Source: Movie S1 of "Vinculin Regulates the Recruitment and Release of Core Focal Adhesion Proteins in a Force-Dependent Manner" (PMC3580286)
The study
The authors express vinculin variants in cultured cells and use drugs, live imaging, force measurements and substrate stretching to study how vinculin works in focal adhesions, the sites linking the extracellular matrix to actin.

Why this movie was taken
It compares variants under two drugs. Cells are vinculin-deficient mouse embryonic fibroblasts expressing a GFP-tagged vinculin variant (green) and LifeAct-mRFP, which labels F-actin (red). Top six panels: Y-27632 (Rho-kinase inhibitor, 100 µM). Bottom six: cytochalasin D (disrupts actin, 2 µM). In each set, upper row: vinFL (full length), vinFL-A50I, vinT12-A50I; lower row: vin258 (D1 head domain only), vin880 (no actin-binding tail), vinT12 (constitutively active full length). A50I reduces talin binding. One image per minute, printed clock 0 to 30 min; the exact moment of drug addition is not stated. No scale bar.

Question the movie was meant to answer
What happens to each vinculin variant in focal adhesions, and to actin and cell shape, during each drug treatment, and does talin binding matter?

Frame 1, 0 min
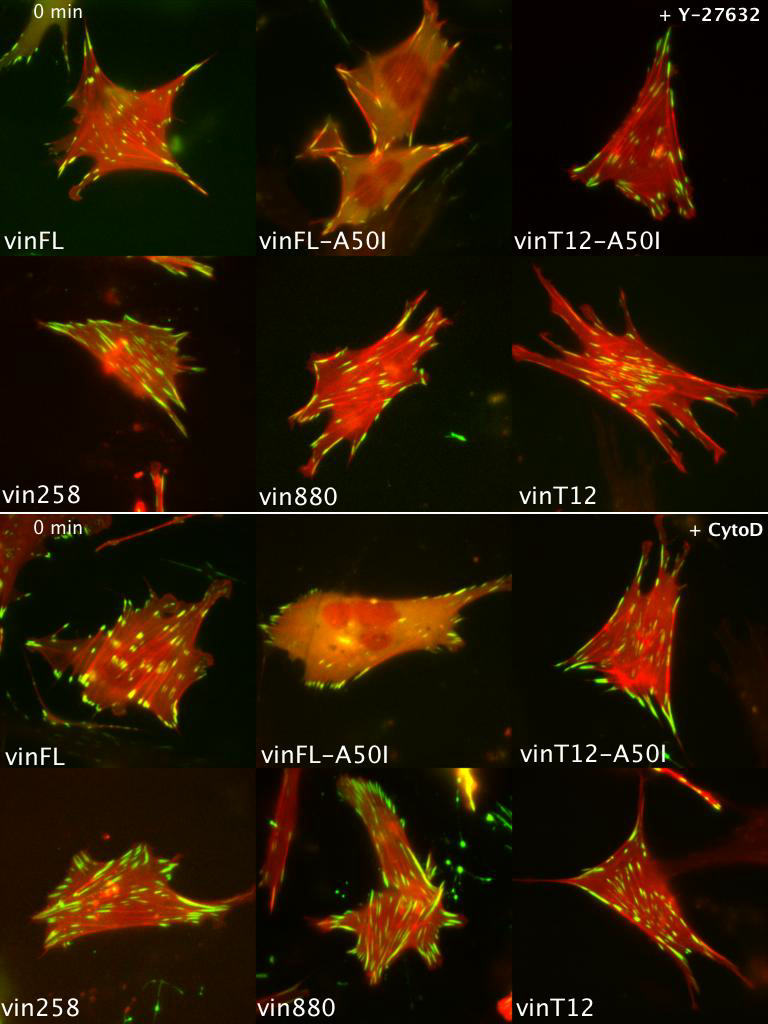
These fibroblasts grip the matrix through focal adhesions, where integrins bind talin, talin's rod binds the vinculin head, and the vinculin tail binds F-actin. Myosin II, activated partly through Rho-kinase, pulls on this chain; from other work, tension unfolds talin to expose vinculin sites, while cytosolic vinculin stays closed by head-tail binding. The variants separate these contacts: vinT12 weakens autoinhibition, vin258 and vin880 lack the actin-binding tail, and A50I weakens talin binding. Y-27632 will remove contractility and cytochalasin D the filaments themselves, testing whether vinculin needs force, actin or talin to remain in adhesions.

The cells still look tensed, so neither drug has had an obvious effect yet. LifeAct shows stress fibres in most cells, concave edges stretch between anchored tips, and every variant occupies elongated adhesions, many aligned with the fibres. The tailless forms already fill many adhesions, so direct actin binding is not required for localisation. vinFL-A50I differs: much of it is diffuse in the cytoplasm, leaving nuclei as darker ovals, with mostly small peripheral adhesions, as expected if closed vinculin with poor talin affinity is recruited weakly. vinT12-A50I is clearly adhesion-enriched, suggesting that opening the molecule compensates, probably through tail contacts or residual talin binding.

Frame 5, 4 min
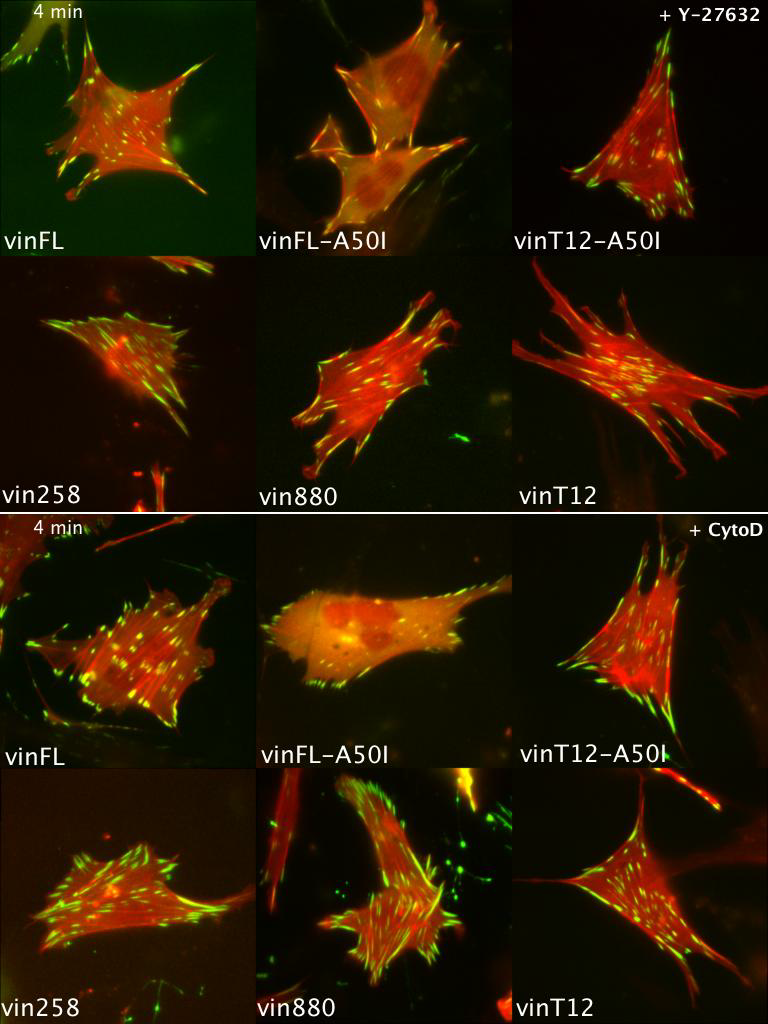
Most of the fibroblasts remain under tension, with the actin network and the adhesions close to steady state. LifeAct still marks straight stress fibres and taut concave edges in both sets, and elongated adhesions persist for every variant. No cytochalasin D cell has reacted by 4 min, so those frames are largely a pre-drug baseline. In the Y-27632 set, the glow outside the vin880 and vinT12 cells dips abruptly at 3 min, perhaps because the drug medium went in there first; the other four show no such step yet.

The shape changes so far are small. The vinFL and vin880 cells draw in membrane between anchored tips, and the vin258 cell pulls in along one side and gives up an outlying adhesion there. In vinFL and vin258, this inward pulling suggests that myosin is still working; in vin880, it could be the first edge response to Rho-kinase inhibition. vinFL-A50I stays largely cytoplasmic, so its weak recruitment precedes any drug effect, whereas vinT12-A50I keeps its adhesion enrichment.

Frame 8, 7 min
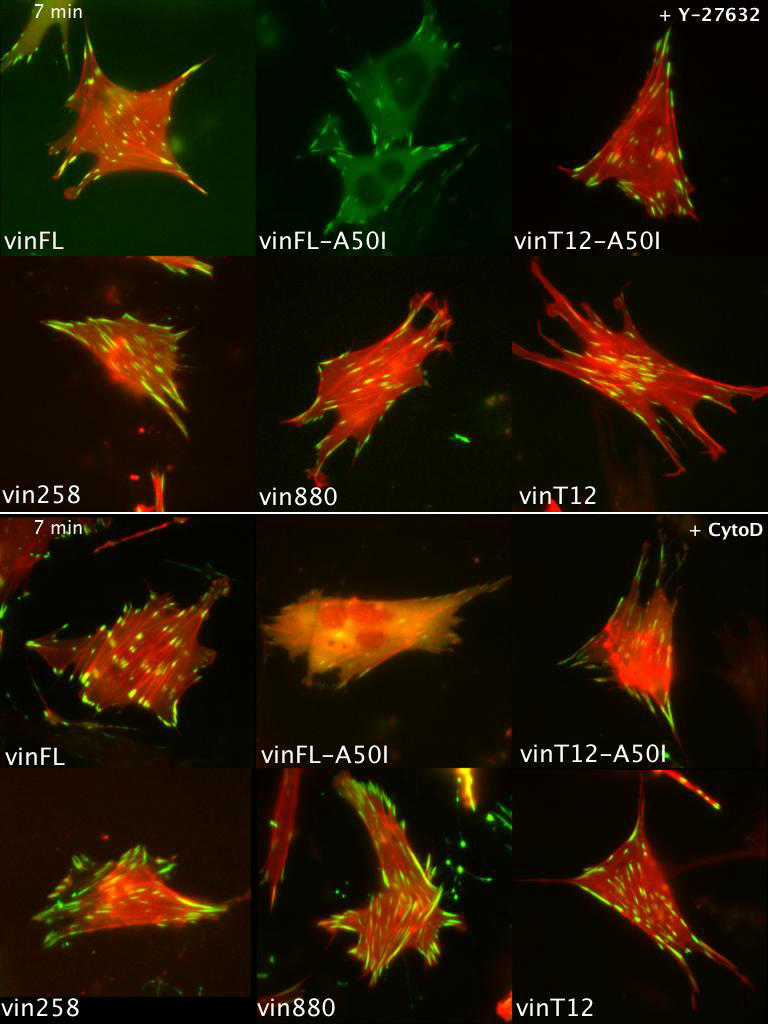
Cytochalasin D is now breaking the actin network in some cells, and the variants already part company. In the vinT12-A50I cell, LifeAct withdraws from the corners and condenses centrally from about 5 min; the vin258 cell follows at about 6 min. Probably, residual myosin contracts a severed, uncapped network that no longer reaches its anchors. Tailless vin258 keeps about three quarters of its starting adhesion signal, much of it in elongated adhesions outside the retreating actin, presumably held by talin. vinT12-A50I has lost about half of its adhesion signal while its cytoplasm brightens, so opening the molecule does not hold it when talin binding is weak.

vinFL-A50I leaves even faster: from 5 min its small peripheral adhesions fade into the cytoplasmic signal as the margin draws in, and only about a quarter remains. Both talin-weakened forms therefore depend on intact actin. vinFL, vin880 and vinT12 still keep most of their actin, but with unknown addition times this lag need not reflect the variant.

Under Y-27632, adhesions persist, with slight tip ruffling in vin880 and vinT12 and some dimming of vin880, perhaps early relaxation. The vinFL-A50I panel lacks LifeAct here, probably a missed channel rather than actin loss.

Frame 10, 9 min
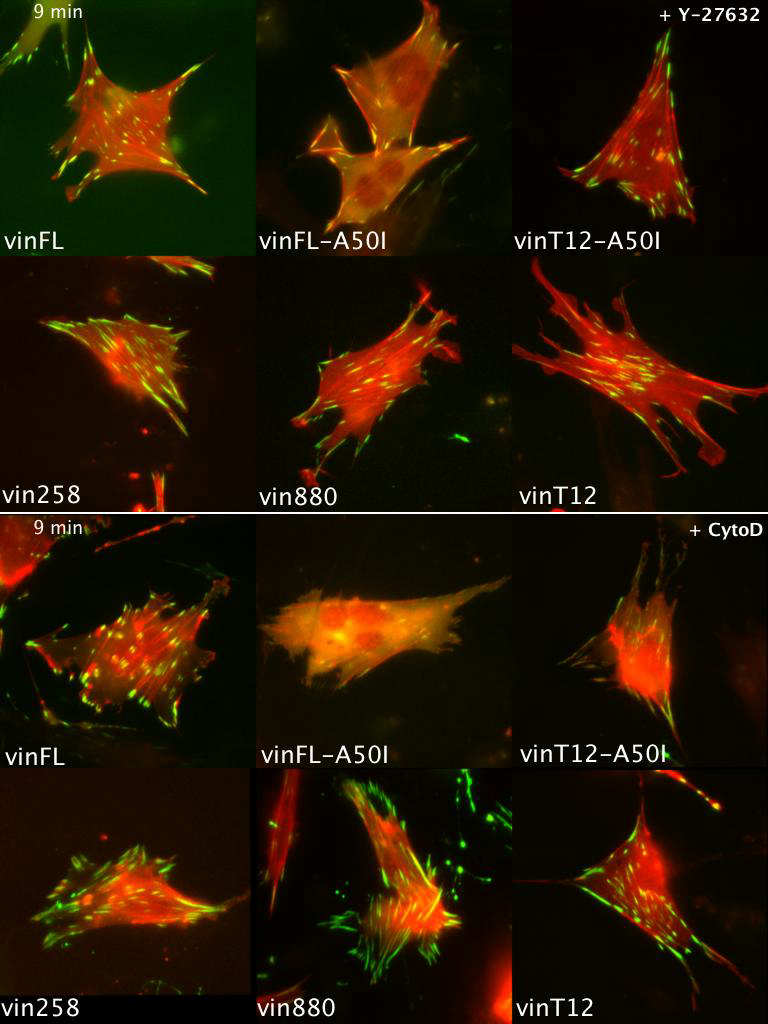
Cytochalasin D has now broken the actin network in the remaining adhesion-enriched cells. The haze around the cells also drops at different minutes in different panels, within a minute or two of each collapse, so the earlier lag in vinFL, vin880 and vinT12 probably reflects staggered drug addition rather than the variant. In the vin880 cell, actin leaves one side process at 8 min and by 9 min has pulled out of the lower margin and the far tip too, stranding elongated vinculin-positive adhesions beyond it. Such a fast collapse suggests stored tension released when weakened fibres gave way. In vinT12, LifeAct masses to one side, while in vinFL it clumps into foci and thins between them. vinT12 adhesions hardly dim; vinFL adhesions persist but have begun to fade. Since tailless vin880 and vin258 stay distinct, retention probably runs through the head and talin.

vinT12-A50I is down to roughly a third of its starting adhesion signal, and its cytoplasm now outshines most of the sites, which points to release more than bleaching.

Under Y-27632, stress fibres and adhesions persist, but vin880 and vinT12 ruffle at their tips, and vinT12 spreads slightly, consistent with early loss of Rho-kinase restraint on protrusion. LifeAct returns in vinFL-A50I, confirming a missed channel.

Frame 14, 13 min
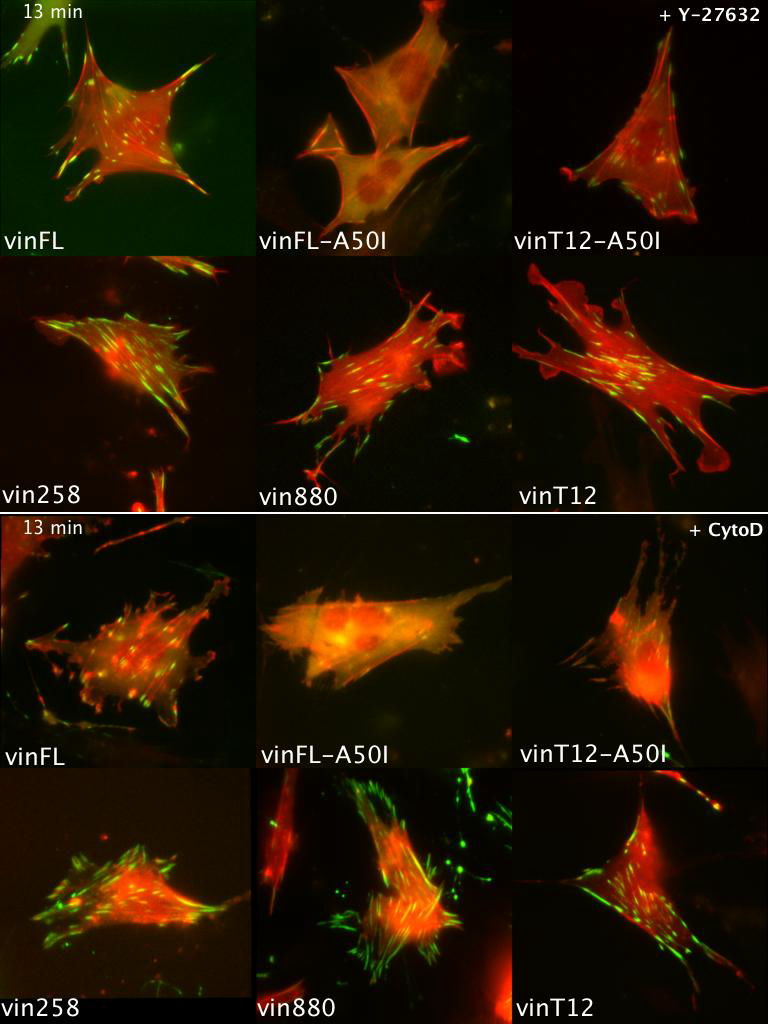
The adhesions are now sorting by variant under both drugs: vinculin that can close, or that binds talin poorly, is leaving, while forms with an exposed, talin-competent head stay. Under cytochalasin D, vinFL falls fast as LifeAct breaks into clumps and the margin becomes ragged, from about three quarters of its starting adhesion signal at 9 min to about a third at 13. Tailless vin258 and vin880 level off at about 60% and open vinT12 at about 80%, even where adhesions lie outside the collapsed actin. LifeAct drops out of the vin258 panel at 10 min, probably a missed exposure, and the GFP alone shows those adhesions still sharp. vinFL probably recloses once released, whereas these variants can stay on talin or rebind it.

Y-27632 gives a similar ranking. From about 10 min, vinFL-A50I and vinT12-A50I each lose about two thirds of their adhesion signal within three or four minutes, and the vinT12-A50I cytoplasm brightens around a dark nucleus, as expected for release. vinFL weakens modestly. Losing both A50I forms to both drugs supports a role for talin binding and suggests that falling tension matters as well as filament loss. Meanwhile vin880 keeps ruffling and vinT12 extends broad lobes, and a ruffle appears at a vin258 tip, so Rho-kinase restraint on protrusion is falling even where vinculin stays.

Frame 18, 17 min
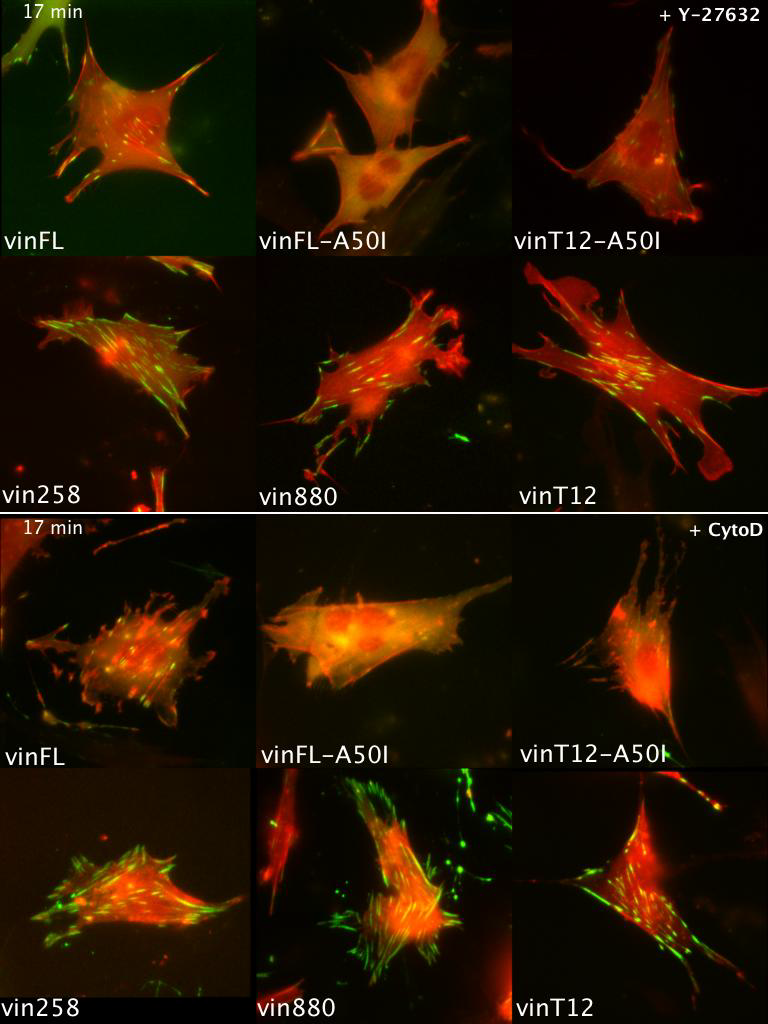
Under Y-27632, vinFL is now clearly leaving its adhesions as contractility falls, with less than half of the starting signal left. Sites beneath the cell body and in the tips fade nearly in step, although the tip adhesions, brighter at the start, stay visible longer, and LifeAct fibres blur into a diffuse signal. The outline hardly changes, so vinculin is lost without the cell detaching; a neighbour's adhesions fade too while its whole-cell GFP stays bright, which argues for release over bleaching. Probably, lower tension lets talin refold and hide its vinculin sites, and released vinFL recloses.

vin258, vin880 and vinT12 keep distinct adhesions, although vin258 dims in this interval and vin880 is at about half its starting signal, so losing tension frees part of the tailless pool. Retention does not block protrusion: vinT12 broadens one ruffling lobe, vin880's ruffles keep reshaping, and vin258 spreads thin sheets from its tip and flank. vinT12-A50I, with only faint adhesions left, sends out a thin process from one corner.

Under cytochalasin D, the ranking holds. vinFL is reduced to small spots as its margin draws in to leave spiky, probably still-attached strands, whereas vin258, vin880 and vinT12 adhesions barely move or dim, including those stranded beyond the collapsed actin.

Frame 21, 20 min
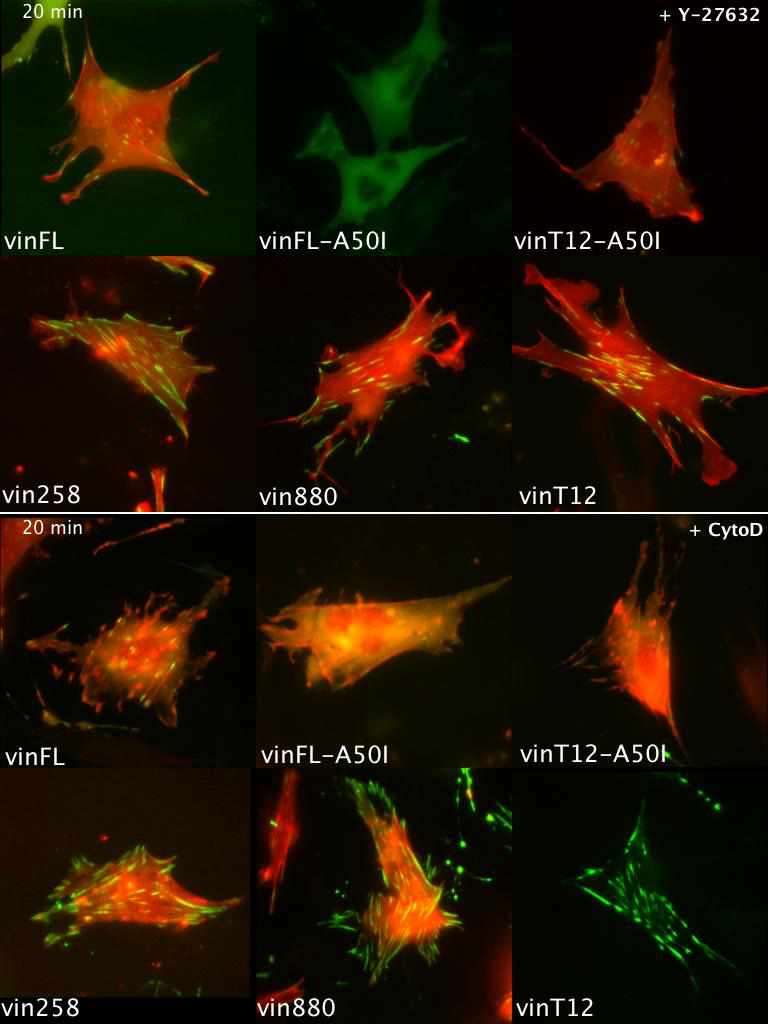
The two extremes of vinculin behaviour are now plain, because LifeAct drops out of two panels at 20 min (probably missed exposures, not actin loss) and leaves GFP alone. Under Y-27632, vinFL-A50I is almost wholly cytosolic, filling the cells around darker nuclei with hardly a distinct adhesion, as expected for a closed head with poor talin affinity. Under cytochalasin D, vinT12 is still concentrated in sharp, elongated adhesions over a faint cytoplasm, so little of the open form has been released despite actin disruption.

Between them, vinFL keeps leaving under Y-27632: its adhesions beneath the cell body dwindle to faint streaks while the cell stays spread, so adhesion to matrix does not require much vinFL to remain. vin258 and vin880 largely keep their patterns under both drugs, at reduced brightness.

With Rho-kinase inhibited, protrusions also turn over: the vin880 ruffle opens into a loop and vinT12-A50I's corner ruffle draws back. Most cytochalasin-treated cells barely change shape, suggesting that the bulk of their collapse is over, but in vinFL-A50I a hole opens through the thin margin of one lobe, probably where a sheet without actin support parts between its remaining attachments.

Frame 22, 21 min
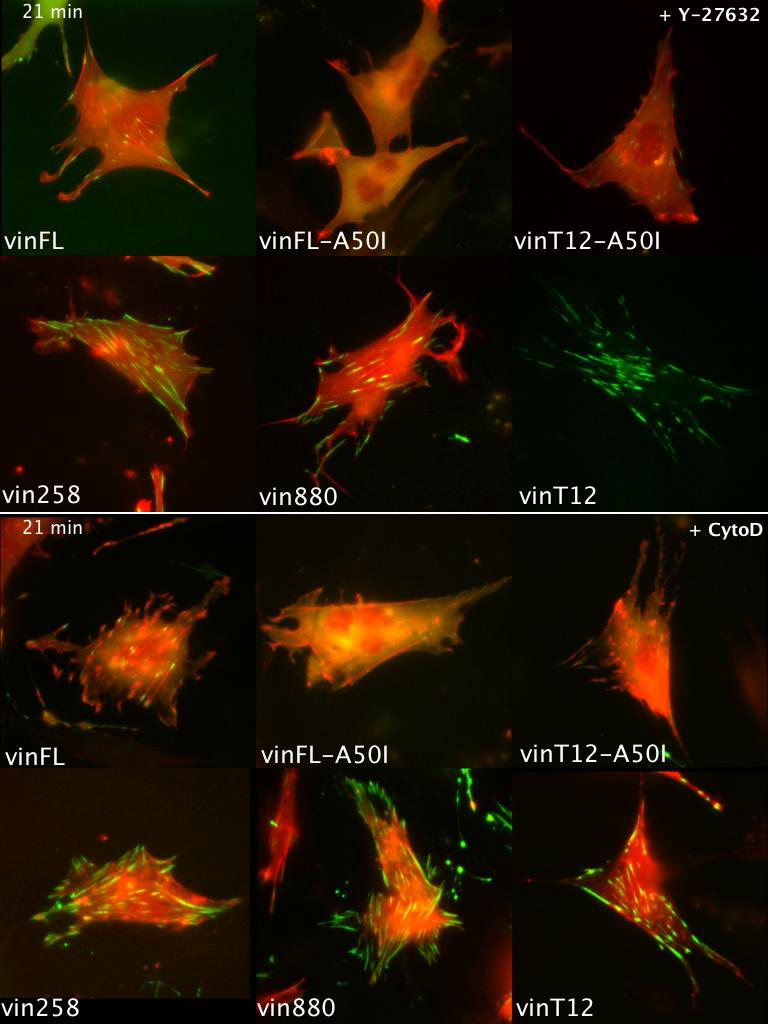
With Rho-kinase inhibited, vinT12 stays in adhesions, but the adhesions themselves are not frozen. LifeAct is missing from that panel at 21 min, probably another missed exposure, and the GFP alone shows sharp, elongated adhesions over a very faint cytoplasm, most still aligned with the cell's former lines of tension. One in the notch beside an arm is bent into a hook, and distinct streaks now lie along that arm and in the lower processes where little signal lay at the start. Retention therefore matches the vinT12 cell in cytochalasin D at 20 min, while living actin probably lets these adhesions bend and new ones grow. Bending and new growth of vinT12 adhesions under Y-27632 have been reported elsewhere (PMC7039207). Few vinculin adhesions lie in the broad outer parts of the ruffling lobes.

LifeAct returns in the vinFL-A50I and cytochalasin-treated vinT12 cells, confirming missed exposures. The vinFL-A50I cells show mostly diffuse actin with brighter edges and no obvious stress fibres, consistent with relaxation. Rho-kinase-inhibited edges keep remodelling: vinT12-A50I's ruffle spreads along its lower margin, and vin880's loop changes shape. The other cells barely change.

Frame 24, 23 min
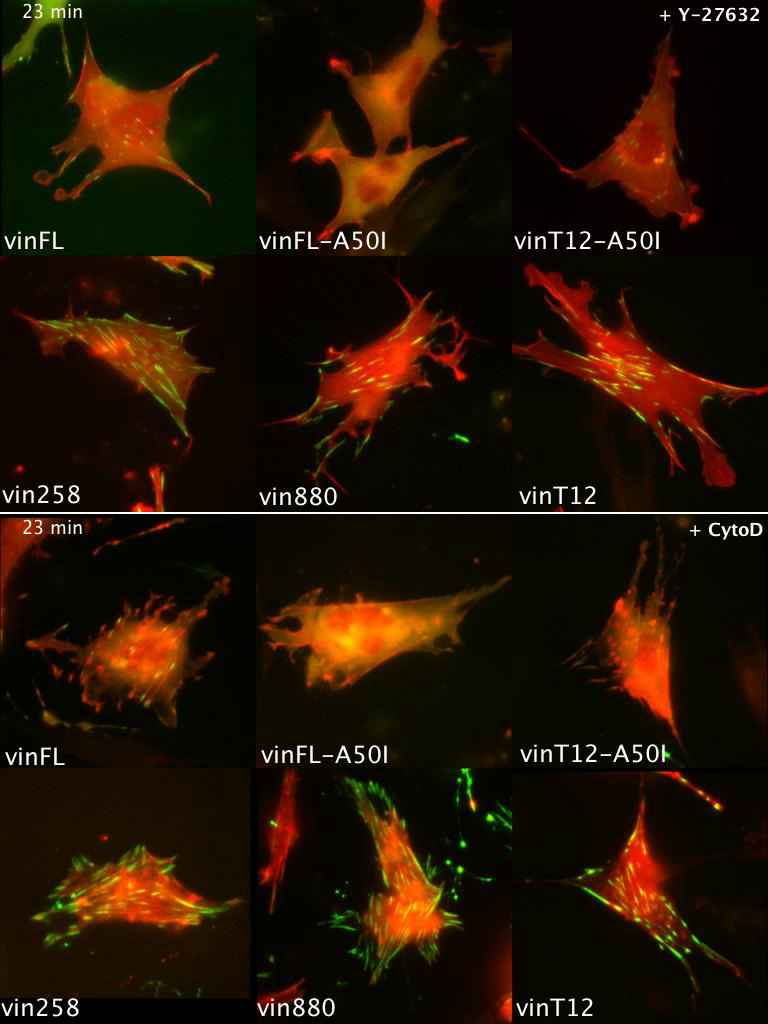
Rho-kinase inhibition has left the cells with long-lived adhesions beside restless protrusions. LifeAct is back in the vinT12 cell, confirming the missed exposure. It shows actin-rich, paddle-shaped lobes reaching past the adhesion field with almost no vinT12 in them, while the arms and lower processes hold bright streaks, several of them newly strengthened. Open vinculin therefore seems able to build adhesions at low tension along the steadier margins, but not in sheets that turn over this fast; in other work such growth needs talin binding (PMC7039207).

Poorly anchored protrusions probably fold and retract easily: vin880's loop collapses into branched strands, vinT12-A50I's corner ruffle becomes more lobed as small ruffles line its sides, and two vinFL tips round into knobs on narrow stalks. Because these ruffles occur across variants, they probably reflect Rho-kinase loss rather than a particular vinculin form. vinFL still holds only faint streaks beneath the cell body.

Most cytochalasin-treated cells barely change, although the hole in the vinFL-A50I margin widens. vin258, vin880 and vinT12 stay in place in their adhesions, so their retention does not need an intact actin network.

